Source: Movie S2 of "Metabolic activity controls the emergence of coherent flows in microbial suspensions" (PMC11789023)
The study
The authors seal dense suspensions of the swimming green alga Chlamydomonas reinhardtii (wild-type strain SAG 11-32b) in air-tight compartments, vary the intensity of red light (660 nm, used to exclude phototaxis), and examine single-cell motility and the behaviour of the whole population. These cells tend to swim upward, against gravity.

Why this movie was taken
It is the side view of a "quasi-2D" compartment (30 mm long, 2 mm high, 2 mm wide), about 8 x 10^7 cells per mL. In the standard protocol the suspension is first held at high light for 10 min; light was lowered to 4.6 x 10^18 photons per m2 per s right at the start of the movie. There is no fluorescent marker: the setup images transmitted red light, so darker areas should hold more cells, although illumination is also uneven near the ends. Single panel; printed clock 0 to 898 s; recorded at 3 frames per s, with many repeated frames in the file. Scale bar 2 mm.

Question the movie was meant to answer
Does the distribution of cells in the compartment change after the light is lowered, and if so how, when and where?

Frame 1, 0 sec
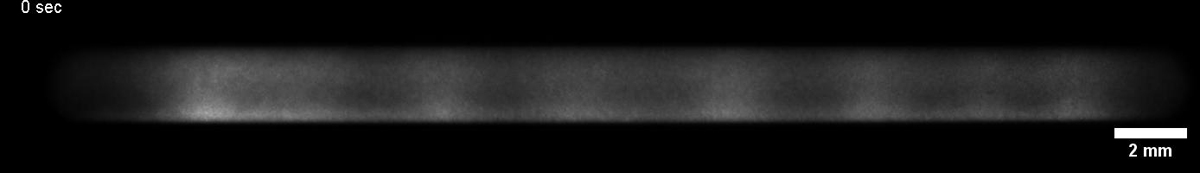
Each Chlamydomonas cell is a roughly 10 µm swimmer that pulls itself along with two flagella, whose dynein motors burn ATP. Its chloroplast uses red light to fix carbon and release oxygen, while its mitochondria consume oxygen to make ATP. In an air-tight compartment this dense population must supply its own oxygen. Lowering the light therefore tests what happens when photosynthesis may no longer cover respiration: oxygen could run down, and motility could change with it. Red light hardly excites the channelrhodopsins that steer phototaxis, so redistribution would more likely reflect metabolism, gravity and flow.

The population starts out already structured, a state inherited from high light. Transmission is highest along the floor and lowest under the ceiling, as expected when upward-swimming cells deplete the bottom and enrich the top. Along the compartment, brighter, cell-poor zones alternate with darker ones about every 4 mm. Cells are slightly denser than water, so such a top-heavy suspension can sink in plumes, and the zones could be weak bioconvection. They could equally be slow sideways unevenness in a nearly stable top-enriched layer, because one frame cannot show flow, and uneven illumination contributes, especially at the dim ends. Since the light has only just dropped, this frame serves as the baseline, before any response.

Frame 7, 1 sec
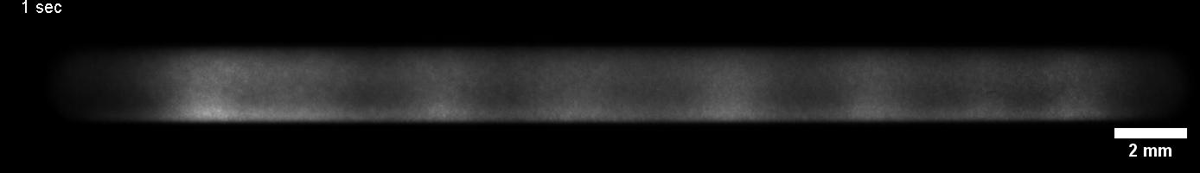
The population has not redistributed in this first second: the cell-poor layer along the floor and the alternating sparse and crowded zones keep their places and contrast. Only the fine graininess differs, which fits swimmers shuffling locally, though camera noise could look the same because single cells are not resolved here. Chlamydomonas typically swims at about 100 µm per second, so even a cell heading straight up would have covered only a small part of the 2 mm height.

The lack of an immediate response is expected if the link to motility runs through metabolism. Photosynthetic oxygen release falls within seconds of dimming, but the cells still have dissolved oxygen to respire. At this density, typical respiration rates would probably take minutes to exhaust it, so flagellar ATP supply should be almost unchanged for now.

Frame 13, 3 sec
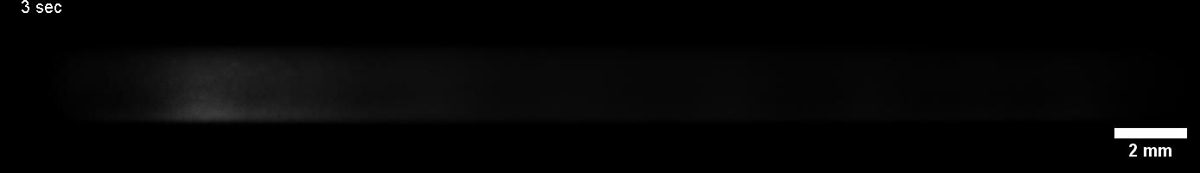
The cells have probably only now experienced the light step. Transmission collapses along nearly the whole compartment within about two seconds, while a swimmer at around 100 µm per second would cover only some 0.2 mm, so migration cannot explain it: this is less illumination, not more cells. My earlier notes placed the drop before the first frame; those frames more likely show the population still under high light, so their lack of response says nothing about dimming.

Inside each chloroplast, electron flow through photosystem II should fall almost at once with photon supply, and oxygen release with it. Mitochondria can keep respiring dissolved oxygen, so flagellar ATP probably holds up for now. Near one end, the cell-poor zone along the floor is still visible in its former place, which argues against rapid rearrangement there. Elsewhere the pattern is too dim to judge. The remaining light is uneven, so brightness cannot yet be compared as cell density.

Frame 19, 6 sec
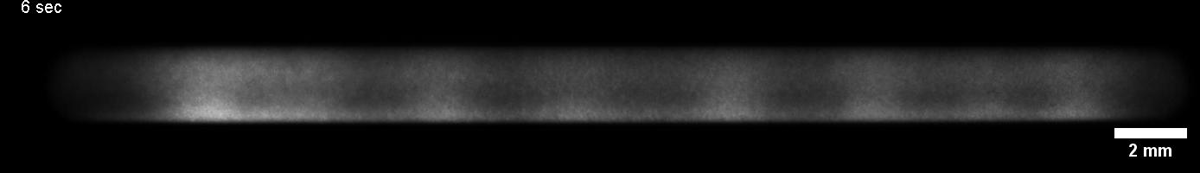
The population has kept its inherited structure through the light change. Within a second of the deepest dimming, the cell-poor floor and the alternating sparse and crowded zones are visible again in the same places, and by 6 s they are brighter still but not displaced. So fast and widespread a recovery cannot be cells swimming away. The illumination along the compartment has also changed: compared with 1 s, the outer parts gain more brightness than the centre. That fits a new lamp setting, probably with the camera adjusted to match, so the light step most likely came during this transient. Brightness alone still does not tell us how much light the cells now receive.

Within both the sparse and the crowded zones, transmission falls from floor to ceiling once the uneven illumination is allowed for, so cells are most crowded near the top. That is the arrangement upward swimming builds, and a heavy layer over lighter fluid is poised to overturn. If photosynthesis has dropped, dissolved oxygen probably still supports flagellar ATP. This frame is a better low-light baseline, because the illumination has nearly settled.

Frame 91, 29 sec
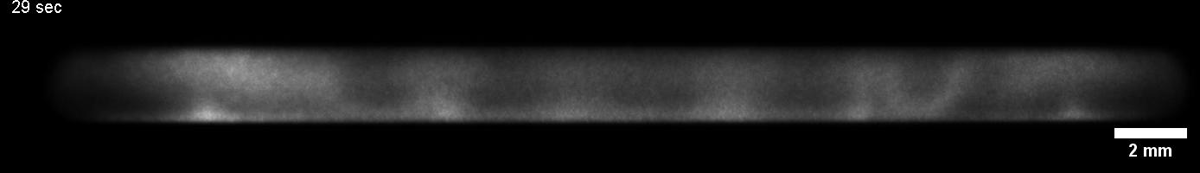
The population near both ends is now rearranging, the first clear movement since the dimming. From about 13 to 18 s onward, crowded suspension extends inward at low to mid-depth, and sparse suspension comes to lie above it. The cell-poor floor zones there shrink to small mounds. Toward the scale-bar end, a cell-poor band bends up from the floor around a crowded pocket by 26 to 29 s, probably floor fluid being lifted ahead of the denser suspension.

Such a coherent, curving front over millimetres suggests flow carrying cells: crowded suspension is heavier, so it slumps and pushes lighter fluid up, while individual swimming adds little. Elsewhere, sideways differences in algal density are known to drive such flow without any threshold (PMC13014229). The central sparse zones hardly shift, so the inherited top-enriched pattern persists there.

Lower light may have upset the balance between upward swimming and sinking. In thin sealed compartments of this alga, swimming speed begins to fall as soon as light is lowered and drops strongly after some tens of seconds (PMC8633776). An instability already under way could look the same, however, and motility itself is not visible here.

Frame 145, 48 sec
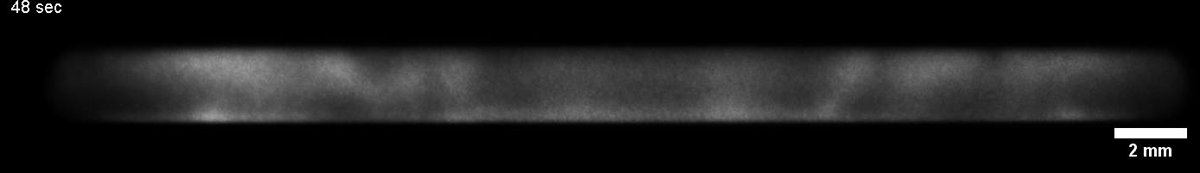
The rearrangement is now advancing from both ends toward the middle, overturning one crowded zone after another. Toward the scale-bar end, the cell-poor band lifts from the floor, squeezes the crowded pocket against the ceiling and by 41 s replaces it with sparse suspension lying over crowded. A similar pocket near the other end becomes encircled around 38 to 41 s and is shrinking by 48 s. The next sparse column on the scale-bar side then leans, its foot pushed toward the centre, while the central zones barely change.

Crowded suspension probably runs inward along the floor as a gravity current and lifts lighter fluid. Each edge creeps at only some 40 µm per second, and the first one fades near where it began. Overturning nevertheless breaks out about 3 mm farther inward within 20 s, at the next sparse column. The disturbance therefore seems to spread by tipping neighbouring top-heavy regions in turn, rather than by one front carrying the same cells. Crowded below sparse reverses what upward swimming builds. The near-symmetric, sequential advance makes ordinary unsteady convection less likely than I suggested, but whether dimming or weakened swimming triggered it remains unproven.

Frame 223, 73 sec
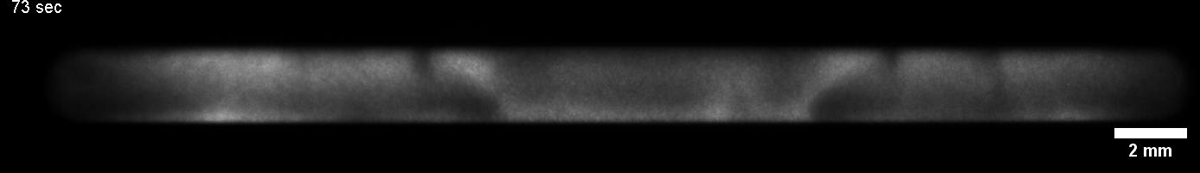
The population has organised into two facing, crowded tongues that slide inward along the lower half of the compartment, lifting the sparse suspension ahead of them. The pocket against the ceiling away from the scale bar pinches down to a thin strand by about 61 s, and a rounded, cell-rich nose undercuts the next sparse column, matching the one opposite. That near mirror symmetry strengthens the case for paired gravity currents. Averaged over the middle of the compartment, crowding in the lower half now exceeds that in the upper half, the reverse of the start, and this balance tips between about 40 and 60 s.

The noses creep on: the scale-bar one gains roughly 0.9 mm in 25 s, about 35 µm per second. Swimming could match this pace, so speed alone does not prove transport by flow; the steep, coherent fronts and lifted sparse fluid still do. The intact central pattern may resist them.

Narrow crowded strands at the ceiling are probably remnants of the squeezed crowded pockets. A thin sparser film persists beneath the noses, perhaps because cells there still swim upward, or because flow is slow at the wall. Oxygen and motility remain unmeasured here.

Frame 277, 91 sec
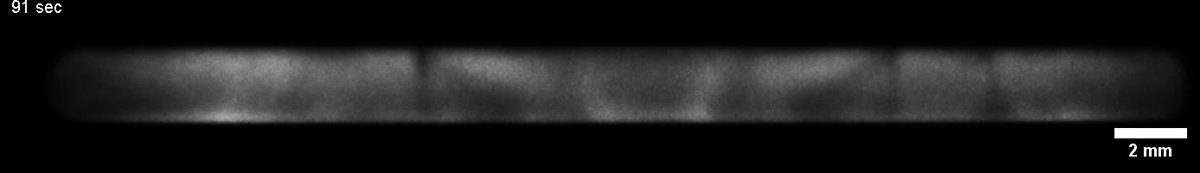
The overturning has now reached the middle, so I was premature to suggest that the central pattern resists it. On the scale-bar side of centre, a crowded column reaching down from the ceiling disappears between about 76 and 83 s, and the matching region on the other side follows by about 90 s. On each side sparse suspension takes its place above and more crowded suspension lies below, the same inversion seen earlier nearer the ends. The cell-poor floor shrinks from roughly 8.6 to 3.7 mm long, and two sparse columns rise from its edges around a last crowded pocket under the ceiling.

Chlamydomonas sediments at only a few micrometres per second, so cells sinking individually could not do this in 18 s; bulk flow probably exchanges the layers. The two crowded noses gain only about 0.4 to 0.6 mm each while their steep fronts blur and fade, perhaps because they spread or mix, or because cells swim out of them. Narrow crowded strands persist at the ceiling, so some of the older crowded zones survives. Whether motility has weakened still cannot be read here.

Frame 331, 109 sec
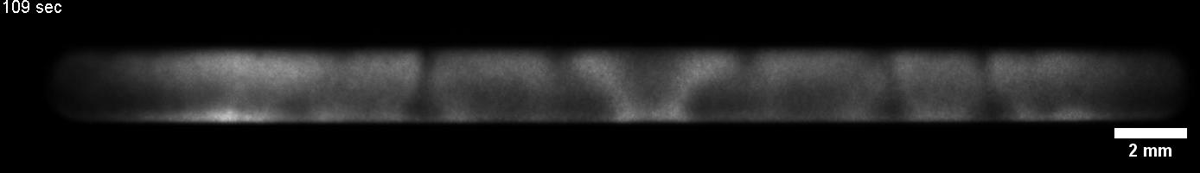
The population is completing its overturning at the centre, where crowded suspension closes in along the lower half from both sides. The feet of the two sparse columns are pushed together while their tops spread outward under the ceiling, so the last crowded pocket becomes a funnel. The cell-poor floor beneath it narrows from about 3.7 to 2.1 mm, each edge moving roughly 40 µm per second. That steady pace is within swimming range, but the opposite motions of top and foot fit paired circulation, with crowded fluid running inward below and lighter fluid escaping outward above.

The two earlier noses flatten and fade into a broad crowded lower layer. Meanwhile, some narrow crowded strands reach from ceiling to floor and darken at the foot. I called them remnants, but they may be active plumes, fed by cells still swimming upward and draining the ceiling. If so, motility is not lost, though weakening remains possible.

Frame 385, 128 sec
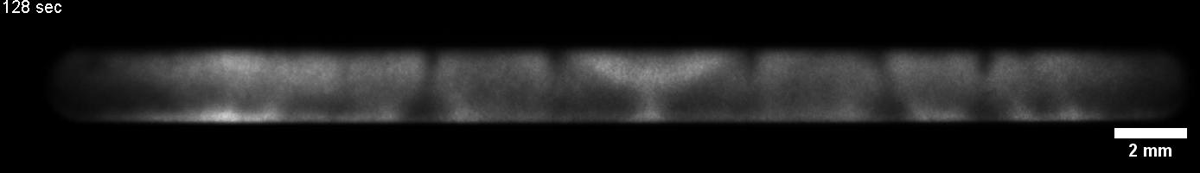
The central overturning is almost finished: crowded suspension converging from both sides narrows the last sparse column to a stalk. Its foot on the floor shrinks from about 2.1 to 0.9 mm, and just above the floor the stalk is about equally narrow. Meanwhile the crowded funnel above clears from the bottom up within about 15 s, and a sparse cap some 4 mm wide spreads under the ceiling. The converging dense fluid probably squeezes lighter fluid up through the gap; cells swimming upward could help empty the funnel, but would not explain the sideways narrowing.

Elsewhere, the lower layer is becoming less crowded and small sparse patches emerge along the floor, between narrow strands that sharpen at the ceiling and, in places, broaden at the floor. This supports active plumes, with cells still climbing off the floor and being returned in sinking strands. The dimming response so far therefore looks more like a reorganised distribution and flow than a loss of motility, although swimming speed and oxygen remain unmeasured here.

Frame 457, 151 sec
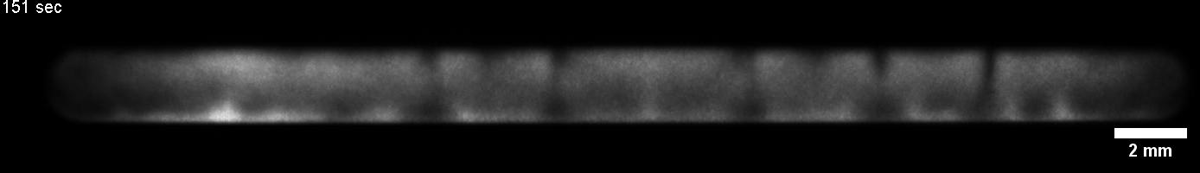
The population has finished overturning at the centre and is now building ordinary bioconvection, which suggests that many cells still swim. The sparse cap flattens against the ceiling by about 136 s, then fades into its surroundings, while the two crowded lobes below it become less distinct. Sedimentation alone would clear such a cap further, so cells probably swim up into it, although mixing by residual flow could contribute. The central sparse stalk persists at roughly 0.8 mm wide until about 140 s, then blurs and broadens to about 1 mm.

Away from the centre, the crowded strand nearest the scale bar darkens and extends downward, and its inner neighbour sharpens at the ceiling. From about 143 s, faint notches appear under the ceiling midway between established strands on both sides of centre, perhaps new plumes starting where upward swimmers accumulate. Sparse floor patches sharpen into upward-pointing mounds, fitting depleted fluid drawn up between sinking plumes. Weaker swimming or falling oxygen cannot be excluded.

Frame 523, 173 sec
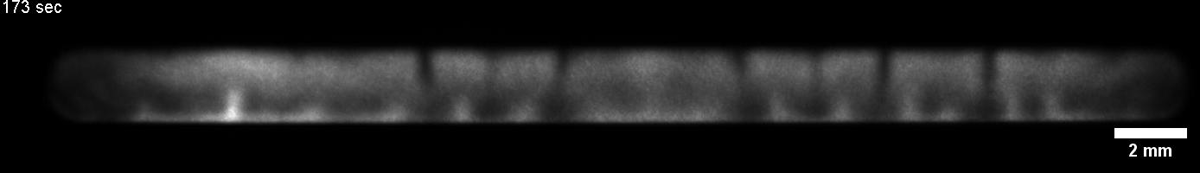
The population is actively making new convection plumes, so many cells must still be swimming upward. The faint ceiling notches I called possible new plumes at 151 s are now clear, narrow crowded strands by about 159 to 166 s, one on each side of centre, roughly midway between older strands. They cut the local plume spacing from about 3.6 to 1.8 mm, close to the compartment's depth. Crowding then increases in the lower half beneath them, fitting cell-laden fluid sinking from the ceiling.

Between plumes, depleted floor fluid is gathered into narrow rising columns: the strongest, away from the scale bar, grows from about 0.6 to 1.1 mm tall in 22 s while narrowing. That is roughly 20 to 25 µm per second, probably upwelling that balances the plumes.

At the centre, the sparse stalk and crowded lobes fade without a new plume, probably through swimming and mixing. Whether dimming selected this finer pattern remains open, and moderate slowing of the cells could go unnoticed.

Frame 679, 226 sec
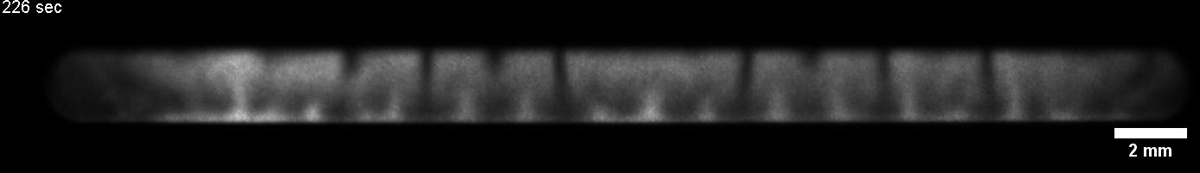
The population keeps extending its bioconvection, adding a plume on the side away from the scale bar. A crowded notch appears under the ceiling there by about 191 s and deepens by 226 s, roughly 2 mm outside the nearest strand. This spacing again approximates the compartment depth. The established strands hold their positions, while the two younger ones edge slightly toward the centre.

At the centre, no lasting strand divides the 5 mm gap, but the cells are not idle. The floor layer there becomes sparser, gathers into three mounds by 208 s, and the middle one rises to nearly 1 mm by 226 s. Upward swimming probably strips cells off the floor, and converging flow lifts the depleted fluid.

Slanting crowded streaks develop at the scale-bar end, perhaps plumes sheared by circulation, though dim light makes this uncertain. Nearly four minutes in, swimming evidently still sustains convection; falling oxygen or modest slowing remains possible.

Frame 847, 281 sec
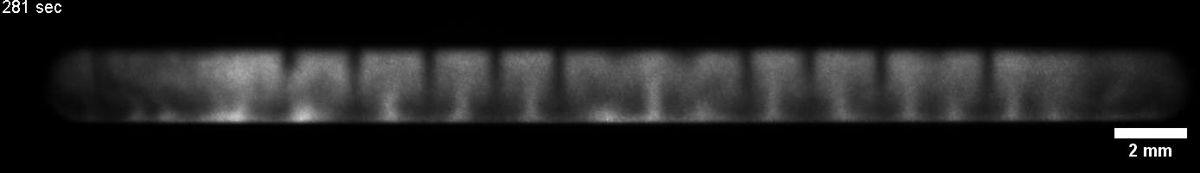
The population continues to fill its gaps with convection plumes, so upward swimming is still feeding the ceiling nearly five minutes in. Away from the scale bar, another crowded notch is clear under the ceiling by about 235 to 244 s, roughly 1.9 mm outside its neighbour, and sharpens into a sinking plume by 273 to 281 s. As crowding spreads below it, the nearby sparse column weakens and the depleted floor layer contracts into compact mounds, as expected if sinking suspension pushes floor fluid aside. On the scale-bar side, a fainter plume develops in the gap between the two outermost strands, with small sparse columns on either side. The younger notches on both sides of centre have become narrow strands like the older ones.

In the 5 mm central gap, the sparse column grows to meet the upper layer, and from about 263 s two faint notches flank its top. They are probably incipient plumes: upwelling spreads beneath the ceiling and sweeps accumulating cells sideways. The slanting streaks at the scale-bar end produced no lasting plume. Regular spacing near the depth suggests a settling pattern, though modest slowing or falling oxygen would not show.

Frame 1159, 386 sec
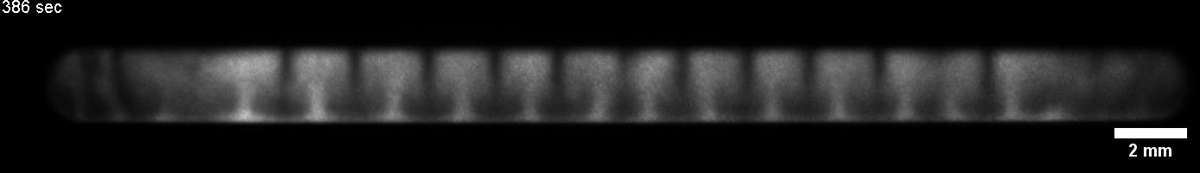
The population has filled its central gap: the two incipient notches beside the sparse column become narrow plumes by about 368 s and hold to 386 s. Across much of the compartment, plumes now lie some 1.5 to 2 mm apart, with depleted fluid rising between them, so upward swimming still feeds the convection more than six minutes in.

The outer plume away from the scale bar proves unsteady. Its ceiling end weakens strongly by 316 s, returns as a broad, shallow notch by 333 s, then narrows and extends into the lower half. It probably drained faster than swimmers refilled it, or crossflow disrupted it. Meanwhile, the neighbouring floor mound shifts about 0.3 mm toward the centre and grows into a column midway between plumes.

At that far end, slanting crowded streaks steepen into two plume-like strands; the scale-bar end forms only passing notches. Motility clearly persists, though falling oxygen or modest slowing remains possible.

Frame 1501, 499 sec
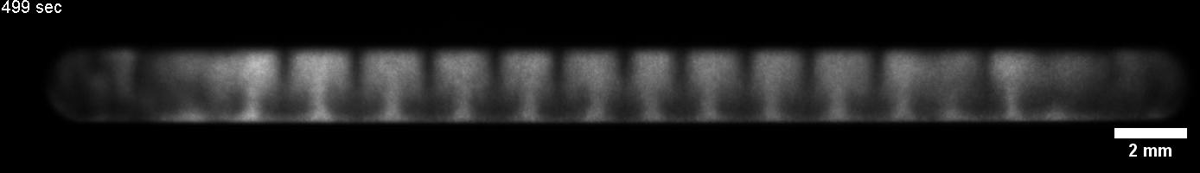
The population has settled into near-steady bioconvection along most of the compartment. Eleven strong plumes and a fainter one toward the scale bar hold their places for nearly two minutes, 1.5 to 2 mm apart, including the once unstable outer plume away from the scale bar. Plumes drain the ceiling continually, so upward swimming probably resupplies them at about the same rate. Between plumes, columns of depleted suspension still rise from the cell-poor floor, where widespread loss of motility should let cells settle.

Rearrangement is confined mostly to the ends. At the end away from the scale bar, the two plume-like strands I described at 386 s break up by 423 s. A new strand forms there by about 441 to 461 s and persists to 499 s, diffuse in its lower part, while a floor mound farther in drifts about 0.7 mm inward. Toward the scale bar, the outermost plume stays sharp, but the faint one just inside it weakens until it no longer reaches mid-depth, and the neighbouring sparse column shrinks. Unequal competition for swimmers between close plumes could cause this; modest slowing or falling oxygen remains undetectable.

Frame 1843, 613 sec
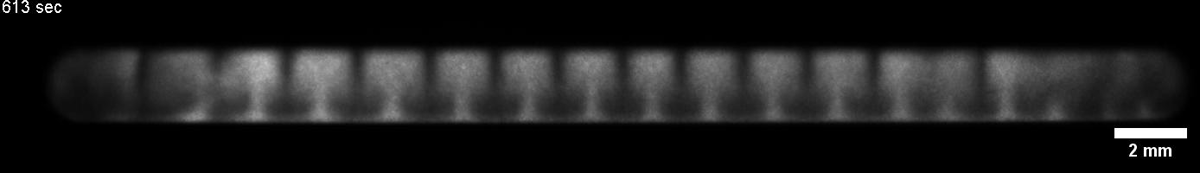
The population maintains its bioconvection and starts one more plume, which indicates that upward swimming still feeds the ceiling more than ten minutes in. Away from the scale bar, a faint crowded notch forms under the ceiling by about 538 s, blurs around 576 s, then deepens to roughly 0.6 mm by 613 s. It splits a gap of about 4 mm nearly in half, restoring a spacing close to the compartment depth. Below and beside it, the depleted floor mound narrows and rises, and by 594 s leans up toward the sparse layer. The faltering start suggests that swimmers accumulate only slowly at the ceiling before enough weight collects to sink, probably because circulation there is disturbed.

The central plumes and sparse columns hardly move, consistent with a steady balance of climbing and draining. Toward the scale bar, the outermost plume stays strong and the faint one inside it stays weak. Beyond them small floor mounds come and go without a lasting plume. A local shortage of swimmers or crossflow could explain this; oxygen and swimming speed remain unmeasured.

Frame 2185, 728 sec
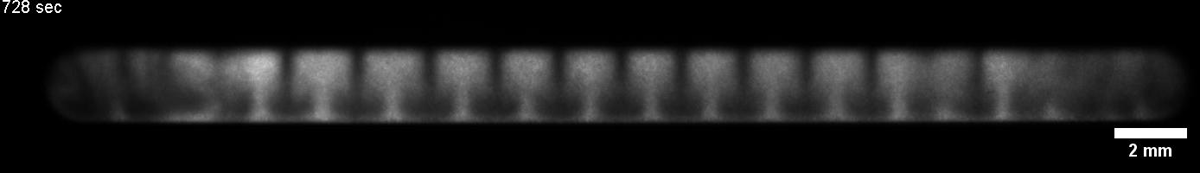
The population keeps its convection steady through the middle, but plumes remain unstable toward the end away from the scale bar. The strong central plumes and the sparse columns between them hold their places, so upward swimming still resupplies the ceiling about twelve minutes in.

The notch that was deepening at 613 s did not last. By 651 s it gives way to sparse suspension under the ceiling above a crowded patch at mid-depth, which becomes a slanting streak by 671 s. Depleted floor suspension rises from about 689 s and joins the sparse ceiling patch by 708 s, but this column breaks by 728 s as a shallow notch returns near the old site. Meanwhile, the outermost strand leans, drifts about 0.5 mm toward the end and weakens.

Crossflow probably shears these plumes before swimmers can replenish them. Dimmer light and lower local oxygen might contribute at the ends, but neither oxygen nor swimming speed is measured here.

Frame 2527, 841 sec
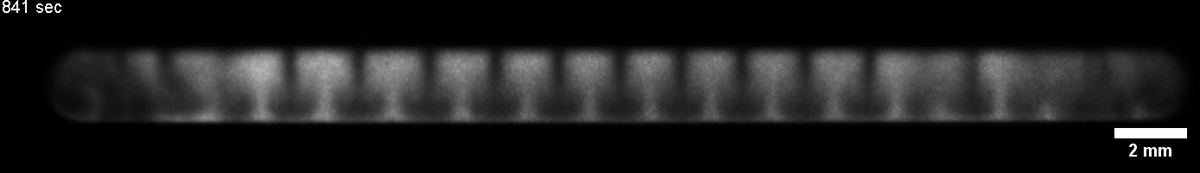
The population still sustains convection fourteen minutes in, and the unsettled end away from the scale bar has formed another plume. Depleted suspension gathers there on the floor and by 766 s rises as a curved column, its top leaning toward that end. The column leans further and blurs by about 800 s, as a crowded wedge forms under the ceiling just inside it. By 841 s the wedge has narrowed into a strand reaching the lower half, about 3.3 mm outside the nearest stable plume. The upwelling probably spreads under the ceiling and sweeps in swimmers until their weight makes them sink. Meanwhile, a strand nearer the end sharpens by 784 s and is lost by 803 s, so the new plume may not last either.

The central plumes and sparse columns hardly change, which fits continued upward resupply. Near the scale-bar end, a faint crowded notch that has come and gone since about 400 s is visible throughout, so convection there stays weak and intermittent rather than newly recovering. Widespread motility loss remains unlikely, though modest slowing or lower oxygen would not show.

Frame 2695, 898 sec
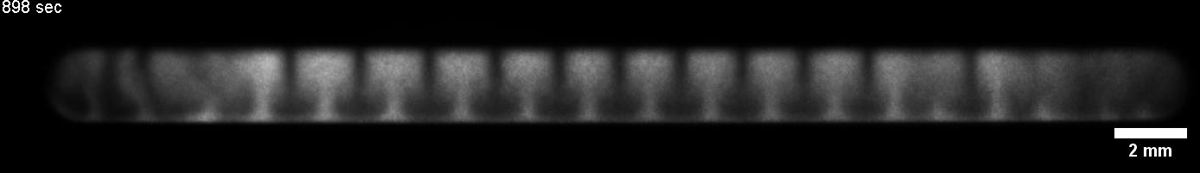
The population ends the movie still convecting, so many cells must still be swimming upward fifteen minutes in. The central plumes and the sparse columns between them hold their places.

Away from the scale bar, the new plume survives but drifts about 0.6 mm outward, roughly 10 µm per second. It extends into the lower half while a second strand sharpens again nearer the end. Between them, sparse suspension narrows and by 898 s reaches the floor as a curved column, probably upwelling between two sinking plumes. Inward of the drifting plume, the depleted floor layer contracts into a mound, as if sinking suspension sweeps it aside. Crossflow, or the uneven spacing there, could drive this drift. At the scale-bar end, the intermittent notch fades again by about 869 s.

The lasting change after dimming is therefore an overturning that spread inward from both ends, then finer plumes and a reversed vertical distribution. Cells began most crowded near the ceiling; averaged over the middle, they are now most crowded in the lower half, and this contrast has kept growing slowly since about 250 s. The layer right on the floor stays less crowded, so the cells have not simply settled out. Weaker upward swimming against the convective return could produce this balance, but neither swimming speed nor oxygen is measured here.

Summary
Chlamydomonas cells use ATP-driven flagella to swim upward; because they are denser than water, crowded suspension can sink in plumes, drawing depleted fluid up. At the start cells were most crowded near the ceiling over a cell-poor floor, with broad sparse zones about 4 mm apart. Nothing moved visibly, so this may be a nearly stable, top-enriched layer rather than active plumes. A transmission collapse at about 3 s was too fast for migration, and the illumination profile differed afterwards, so the lamp probably changed then. From 13 to 18 s, crowded suspension moved inward from both ends along the lower half, lifting sparse fluid above it. This overturning broke out at successive zones and reached the centre by about 83 to 130 s. Narrow ceiling strands, already present during overturning, then multiplied as new plumes (143 to 173 s) and filled the central gap by about 368 s. Eleven strong plumes and a fainter one then held nearly still to 898 s, while those near the ends came and went. Cells became most crowded in the lower half, though not right on the floor. Many must have kept swimming upward to resupply the plumes, although neither swimming speed nor oxygen was measured.

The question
The movie answers largely yes for how, when and where. The distribution changes from a top-enriched layer with broad zones (0 s), through inward-spreading overturning (48 s), to narrow plumes about 1.5 to 2 mm apart with sparse columns between them (151 and 386 s), which persist at 898 s. Rearrangement begins near the ends within 13 to 18 s, finishes at the centre by about 136 s, and settles along most of the compartment after about 368 s. The vertical order reverses between about 40 and 60 s, and the lower-half excess still grows slowly at the end. The timing supports dimming as the trigger. In thin sealed compartments, dimming makes these cells swim more slowly, strongly so after tens of seconds (PMC8633776); that could let a top-heavy layer sink. Without a long high-light baseline or undimmed control, the cause is unproven here. Uneven light makes densities near the ends uncertain.

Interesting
1. Plume spacing settles near 1.8 mm, close to the 2 mm depth. Yet the paper's companion top view of a 1 mm high compartment, at lower light, ends with plumes roughly 1.5 to 2 mm apart, so spacing may not simply follow depth. Width, cell density, light, or the balance of swimming and sinking could set it. I am confident of the spacing, not its cause. Vary depth, width and light independently while tracking swimming speed.

2. Overturning starts at both ends and travels inward. In the companion movie new structure also starts at the rim, but only after about four minutes. End walls or dimmer local light may create sideways density differences, which drive flow without a threshold in other algal suspensions (PMC13014229). The sequence is clear; the trigger and the difference in delay are guesses. Use even illumination, longer compartments or one shaded end, with particle tracking to measure flow.

3. Convection persists for 15 minutes in a sealed, dense suspension, while cells shift into the lower half. At typical respiration rates, dissolved oxygen would last only minutes without photosynthesis, so residual photosynthesis or fermentation might sustain flagellar ATP at a lower swimming speed. Persistence and the shift are clear, the energy source and any slowing unknown. Combine oxygen sensing and single-cell tracking with darkness, photosystem II inhibition or fermentation mutants.

